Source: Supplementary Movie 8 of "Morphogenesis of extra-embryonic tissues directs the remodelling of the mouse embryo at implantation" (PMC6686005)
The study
The authors film mouse embryos developing in culture around implantation, when the hollow blastocyst becomes the elongated egg cylinder, and study how the embryonic epiblast and the extra-embryonic tissues (trophectoderm and its derivative the extra-embryonic ectoderm; primitive endoderm and its derivative the visceral endoderm) behave.

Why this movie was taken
It is a basic description of untreated early post-implantation development. Three Lifeact-GFP transgenic embryos, recovered at E4.75, are shown side by side as three examples, not as different treatments. Lifeact-GFP labels filamentous actin, shown in yellow, and so helps reveal cell outlines. Imaging was on a multiphoton microscope with 1 µm z-steps; whether each frame is a projection or a section is not stated. Frames are 5 min apart, 57 time points, about 4 h 40 min in all. No clock or tissue labels are visible. Each panel has a white scale bar; its length is not stated for the movie.

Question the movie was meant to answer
How do the overall shape of the embryo and the shape and arrangement of its tissues change over this period?

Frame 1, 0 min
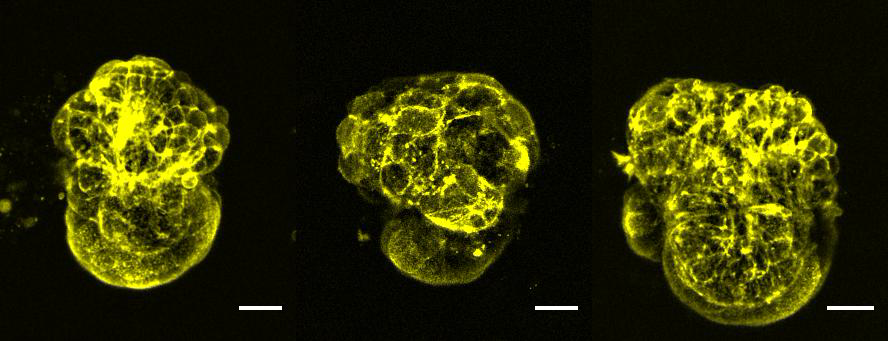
An embryo at this stage is turning from a hollow blastocyst into an elongated egg cylinder, and three tissues must reshape together. The epiblast, which will form the fetus, sits beneath polar trophectoderm, which gives rise to extra-embryonic ectoderm, and primitive endoderm spreads over it as visceral endoderm. In other work, epiblast cells polarise into a rosette and open a lumen, while polar trophectoderm thickens and folds inward. Cortical actin, coupled to myosin and cell junctions, can drive such changes, so Lifeact-GFP reports both cell outlines and where the contractile machinery may be concentrated. These untreated embryos will show how tissue shape and whole-embryo shape change together.

All three already have two distinct domains. The smooth, rounded end is probably epiblast wrapped in visceral endoderm; in the third embryo, the inner mass has actin-rich boundaries converging toward its middle, consistent with a rosette, though no lumen can be identified. The opposite end is probably trophectoderm-derived, with bulging, loosely ordered cells and dense F-actin accumulations, including a strong midline streak in the first embryo. That streak could be apical surfaces drawn together by infolding, or simply overlapping cortices. The embryos remain compact and differ in form, perhaps through stage or orientation.

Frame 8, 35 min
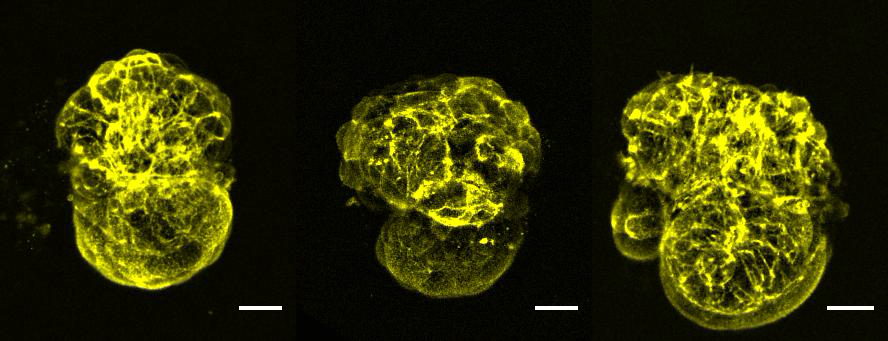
The distal, presumed epiblast-containing domain is beginning to emerge from beneath the trophectoderm-derived tissue, most clearly in the second embryo. Its smooth dome becomes wider and extends farther over successive time points, while the opposite end changes little in overall size. Half an hour is short for growth alone, so tissue rearrangement or relaxation after recovery probably contributes, though tilting could expose more of the dome.

In the third embryo, the inner mass is gathering its F-actin into one place. At 10-20 min F-actin sits in several separate knots, two of them side by side; by 30-35 min these have drawn together into one elongated focus from which long cell boundaries fan out. This strengthens the rosette interpretation: epiblast cells probably gather their apical actomyosin there, although a small turn could also line the knots up. No lumen is evident.

The first embryo's midline streak breaks up into a meshwork, and a transverse actin-rich band becomes clearer at the tissue border. The embryo also seems to turn, since a round cell at that border shifts across it, so the streak is weak evidence for infolding. The band could be a contractile boundary or tissue layers seen edge-on.

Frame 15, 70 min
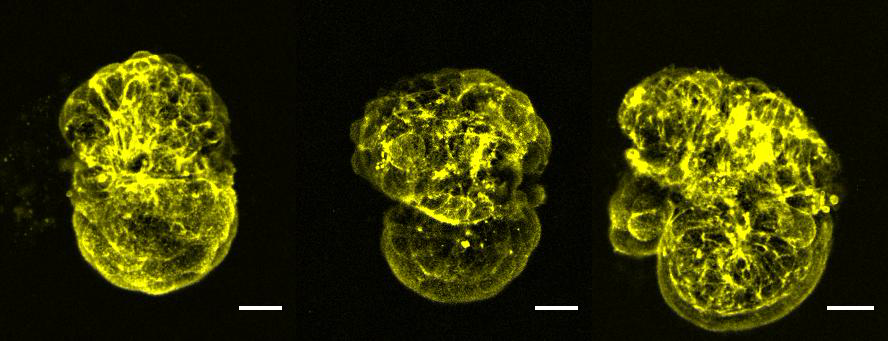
The third embryo's epiblast is now holding a rosette-like arrangement. Its long actin-rich boundaries keep meeting at one focus near the middle of the mass, drawn out toward the extra-embryonic border, and the radial pattern is clearest at 40-60 min. Persistence for over half an hour makes chance overlap of cell outlines less likely and fits wedge-shaped cells sharing an apical centre; in other work about half of embryos recovered at this stage contain such a rosette [PMC3991392]. A rounded, actin-edged cell lies against the focus at 35-50 min, perhaps rounding up to divide. No lumen can be identified. A dimmer, smoother rim, probably visceral endoderm, follows the mass closely.

Trophectoderm-derived cells are far less settled. In the second embryo, their well-outlined contacts and dark gaps break into patches by about 50 min, then a dense F-actin streak forms by 60-70 min, suggesting junctional remodelling, although rotation could bring other cells into view. The thick actin edge facing the dome persists as the dome widens.

The first embryo's transverse band sharpens by 45 min and persists, with actin-rich strands fanning toward it. This could be a tensioned tissue boundary, but tension is not measured here. Overall elongation remains slight.

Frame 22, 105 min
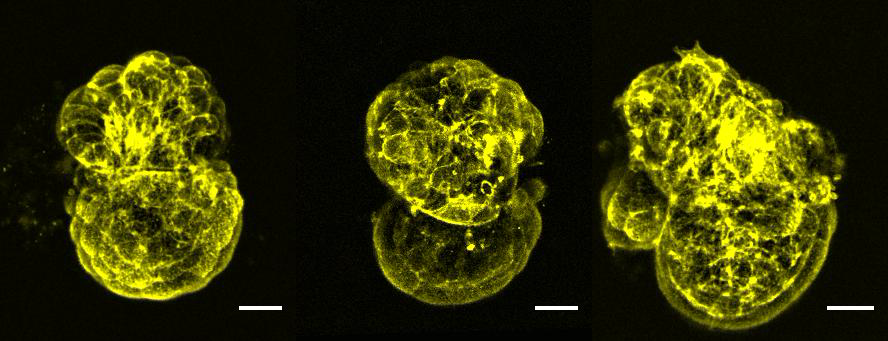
The trophectoderm-derived tissue is now drawing in at its sides and extending along the embryo's long axis. In the second embryo it changes from broad and flattened to rounder and taller, mostly after 80 min. In the first, a waist deepens at the actin-rich border, while the distal domain lengthens slightly. Internal F-actin may help: in the first embryo, strands gather into a dense focus above the border; in the third, two dense patches move closer together. Contractile cells could be pulling tissue inward, but actin alone does not show force, and turning could contribute.

The third embryo's epiblast loses its clear single focus after about 90 min, as F-actin spreads into patches along its midline. An elongating apical centre could explain this, but so could a shifted view; no lumen is resolved. The rosette therefore no longer looks stable.

Small F-actin rings appear near the second embryo's border by 100 min. They could be blebs, vesicles or dying cells being cleared.

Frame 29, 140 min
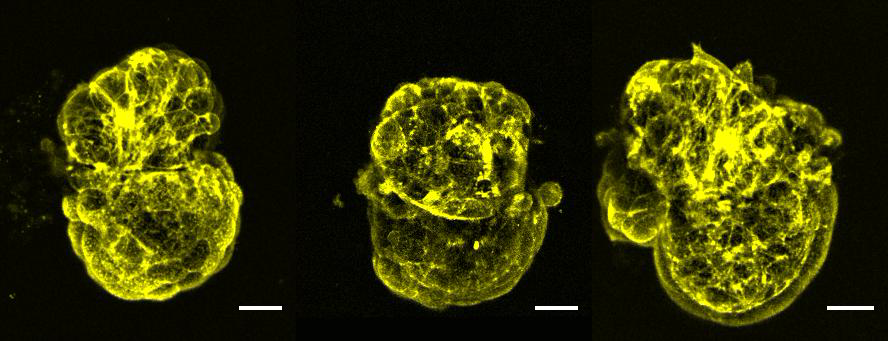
The trophectoderm-derived tissue is concentrating its F-actin into compact internal foci, as if neighbouring cells were gathering their narrow ends together. In the third embryo, the two dense patches merge into a star-shaped focus by about 130 min; in the first, scattered strands condense into one focus, with actin-rich cell boundaries fanning out to bulging surface cells. In other work, the extra-embryonic ectoderm forms an actin-rich inward fold around this stage [PMC1978209], and this geometry fits, but tissue polarity and force are not visible.

The second embryo's upper domain becomes shorter, mainly between 115 and 130 min, so the axial extension I described there was not sustained. It also narrows by about an eighth, and the distal domain is now the wider of the two. Tilting along the axis would shorten the tissue but would not narrow it, so compaction or inward folding probably contributes. By 140 min smooth distal tissue stands up as shoulders beside its base on both flanks, perhaps the first sign of visceral endoderm climbing over it. Its actin streak lengthens above a small dark opening.

The third embryo's epiblast midline dissolves into a meshwork, which weakens the case for an elongating apical centre; no lumen is evident.

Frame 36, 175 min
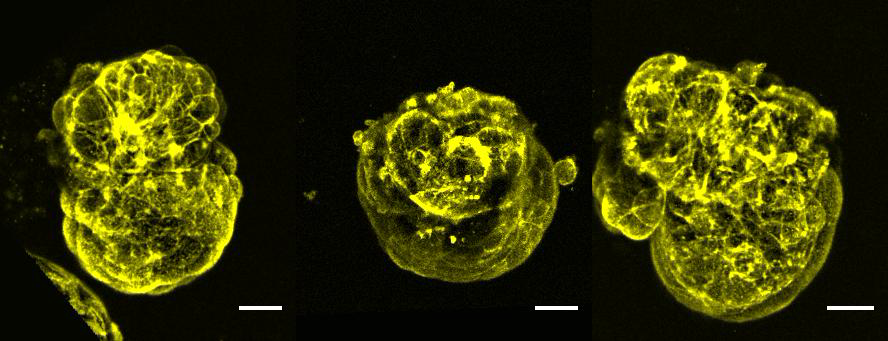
The extra-embryonic tissue now looks more as if it is folding inward, because F-actin lines up along streaks that could be cell ends pressed together. The third embryo's star-shaped focus, strong at 145 min, loosens by 155 min, but from about 160 min a dense streak runs inward from the free surface, with elongated boundaries meeting it, and it persists to 175 min. Apical surfaces lining a narrow cleft would look like this, though no opening is resolved. In the first embryo the focus persists, with cell boundaries still fanning from it, while the transverse band becomes less continuous.

The second embryo's straight streak bends into a hook around a dark core, perhaps the lining of a pocket. The whole embryo also shortens by about an eighth and bright spots on its dome move closer to the lower margin, so it is tilting toward an end-on view. Tilting does not explain everything: the distal tissue broadens by about a tenth, the upper domain narrows by a similar amount, and smooth tissue climbs beside it.

Presumed visceral endoderm also edges upward in the others: a smooth shoulder rises past the border on one flank of the first embryo, and the third embryo's dim outer rim extends higher. No epiblast lumen is resolved.

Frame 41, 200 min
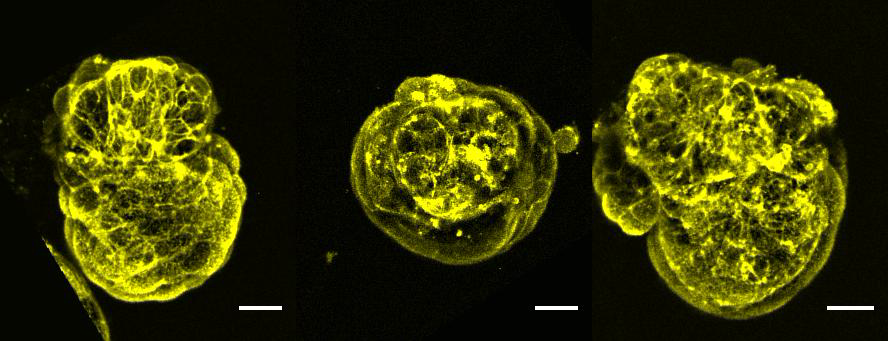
The presumed visceral endoderm is climbing over the extra-embryonic tissue in all three embryos. In the second, smooth distal tissue closes into a complete collar around the upper domain by about 200 min. Tilt toward end-on makes the collar easier to see, but the tissue inside it keeps narrowing, which tilt alone would not do. In the first, the smooth shoulder on one flank now reaches about two-thirds of the way up the embryo. In the third, a thin dim rim extends past the border on one flank with a dark gap beneath it, and on the other the multicellular side lobe stretches upward. In other work, visceral endoderm engulfs the extra-embryonic ectoderm as it folds [PMC1978209].

Extra-embryonic F-actin is still exchanging one arrangement for another. The first embryo's focus loosens at 185-190 min, and by 195-200 min long F-actin-rich boundaries run roughly parallel toward the border; cells elongating along the axis could produce this, as could rotation bringing lateral contacts into view. The second embryo's hook breaks into an irregular clump beside a large rounded, actin-edged compartment, one cell or several. The third's inward streak breaks into patches by 195-200 min. Its epiblast shows no stable rosette or resolvable lumen.

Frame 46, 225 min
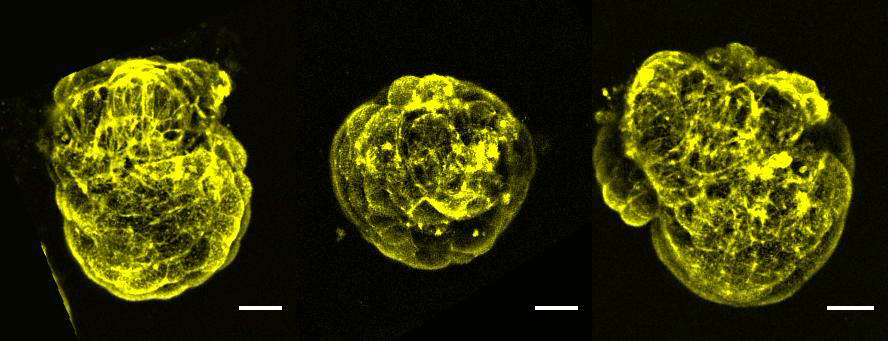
The outer tissue is continuing to enclose the extra-embryonic cells, and in the second embryo it now resolves into large, domed cells, probably visceral endoderm. From about 210 min its smooth, layered rim gives way to a cobblestone pattern with actin-rich contacts, and by 220-225 min the outline is scalloped. The cells could be rounding up at their free surfaces, but the gradual appearance across one side also fits continued rotation bringing their faces into view. The large rounded compartment persists while finer F-actin structure appears across it, making a single smooth-walled cell less likely.

In the third embryo the dim outer rim advances farther up one flank, bridging a dark gap beside the extra-embryonic cells, while the lobe on the other flank stretches upward as a sheet of several cells. Dim rounded cells or blebs also rise behind the free surface. Long curved boundaries arch through the extra-embryonic mass, and a bright cluster persists at the border; no rosette or lumen is resolved.

The first embryo's extra-embryonic domain spreads sideways, mostly after 215 min, without gaining height. Its long, parallel F-actin boundaries crowd together beneath a dense outer edge, supporting aligned, elongated cells, yet the tissue is broadening rather than extending. The smooth shoulder beside it stays high.

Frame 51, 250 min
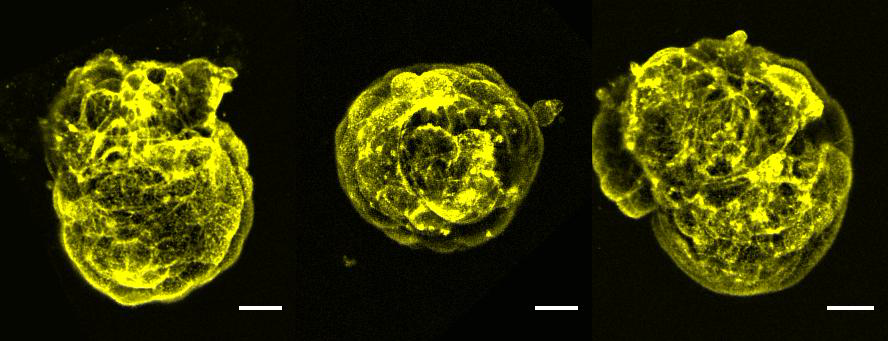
The outer sheet is now closing over the third embryo's extra-embryonic tissue. Its dim rim keeps rising on one flank, and by 250 min a thin layer appears over the upper shoulder, while the sheet on the other flank stretches nearly as far. These cells are probably visceral endoderm, spread thin as they move. Part of the layer emerges within about 10 min, so a slight turn probably also brings already covered surface into profile. Beneath it, the bright border cluster spreads out along a curved line separating a rounder extra-embryonic mass from the distal dome.

The first embryo's distal sheet also gains ground. A nearly continuous actin-rich edge forms above it from about 235 min, nearly a tenth of the embryo's length farther proximal than the border at 225 min. This could be a contractile leading edge or tissue layers brought edge-on. The parallel boundaries draw together into a dense focus by 240-245 min, which then becomes patchier. A rounded, dark-centred bulge appears at the outer surface, perhaps a bleb or swelling cell.

In the second embryo an actin-rich arc begins to frame the inner tissue from about 235 min, and the scalloped outline smooths again by 245-250 min, so doming may be transient or depend on view. No epiblast lumen is resolved.

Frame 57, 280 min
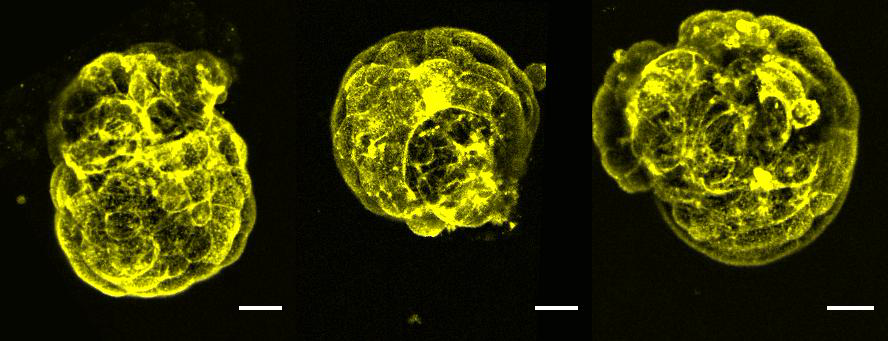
The extra-embryonic tissue now ends up largely wrapped by the outer sheet. In the third embryo, from about 255 min, a continuous layer of broad, dim cells runs from the distal dome up one flank and over the top toward the sheet on the other flank, leaving a dark gap around the inner mass. This layer is probably visceral endoderm. Inside it, extra-embryonic cells keep long, fanning boundaries, and an actin-rimmed sphere, perhaps a bleb or extruding cell, bulges by 280 min.

The second embryo's extra-embryonic tissue is a cluster of cells held within a collar of large, flat outer cells, so the "rounded compartment" I described is better read as multicellular. The F-actin-rich arc framing it becomes sharper and more complete. It could be a contractile leading edge or simply the collar's folded margin. The embryo is turning again, as the cluster shifts toward one margin, but the opening is only about half the collar's diameter.

In the first embryo, F-actin gathers into a midline streak running from the border between bulging cells, clearest at 270-280 min, which fits narrow cell ends meeting in a fold, although earlier foci dispersed. Large rounded outlines, probably visceral endoderm cells, emerge across its distal surface, and a dim smooth layer lies along one side of the upper domain. No lumen is resolved.

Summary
Over these hours the extra-embryonic tissue draws inward and the outer sheet, probably visceral endoderm, comes to cover more of it. At the start, each embryo pairs a smooth distal dome, probably epiblast under endoderm, with bulging, actin-rich extra-embryonic cells. By 35-70 min the second embryo's dome is wider, and separate F-actin knots in the third have joined into one focus, consistent with an epiblast rosette, which is lost after about 90 min without a resolved lumen. The second embryo lengthens until about 110 min (length to width from about 1.15 to 1.4) as its extra-embryonic domain narrows. Extra-embryonic F-actin condenses into foci by 130-140 min and then into changing streaks: a hook in the second embryo (175 min), an inward streak in the third (160-190 min) and a midline streak in the first (270-280 min). From about 140 min smooth tissue climbs the flanks. It encircles the second embryo's upper domain by 200 min, rises in the first from about two-fifths to three-quarters of the embryo's height on one flank, and by 255-280 min forms a layer over most of the third's upper outline.

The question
The movie answers it largely for the outer tissues. Extra-embryonic cells first gather actin-rich narrow ends, which fits folding, and the outer sheet then spreads proximally over them. Other work supports this reading: an actin-rich fold of the extra-embryonic ectoderm appears and is later lost, and visceral endoderm engulfs the folding tissue [PMC1978209]; apical constriction drives the inward movement [PMC8826647]. A companion recording with Pdgfra-labelled endoderm shows endoderm cells enclosing the extra-embryonic region in the same way. Turning contributes, especially in the second embryo, whose late shortening is mostly tilt. Tilt does not explain why its exposed extra-embryonic tissue narrows to about half its starting width while the distal tissue broadens. The embryos end rounder rather than as long egg cylinders; the first gains about a third in outline area without becoming proportionally longer. Lineage, an open fold, contraction itself and an epiblast lumen are not visible, and a rosette is seen only in the third embryo.

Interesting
1. Extra-embryonic F-actin foci and streaks form and disperse within tens of minutes to about an hour. They could be repeated contractions that fold the tissue stepwise, with each focus released once its cells have moved in. I am moderately sure that F-actin reorganises, but not that it contracts. Film myosin with membrane and apical markers in rotation-corrected 3D, then cut foci by laser and measure recoil.

2. An F-actin-rich arc frames the remaining opening in the second embryo from about 235 min. It could be a contractile cable at the endoderm's leading edge, or only the folded margin of the sheet; alternatively, infolding tissue could carry the endoderm along passively. My confidence in spreading is fairly high, but low in what drives it. Cutting the arc, or blocking contractility only in endoderm, would separate these.

3. The third embryo's side lobe is small and rounded at 0 min, contains several cells by 70-175 min and stretches up the flank as a sheet by 280 min. It behaves like visceral endoderm spreading from one side, so displaced endoderm seems likelier than a trophectoderm outgrowth, with moderate confidence. GATA6 and CDX2 staining with lineage tracking would test this.

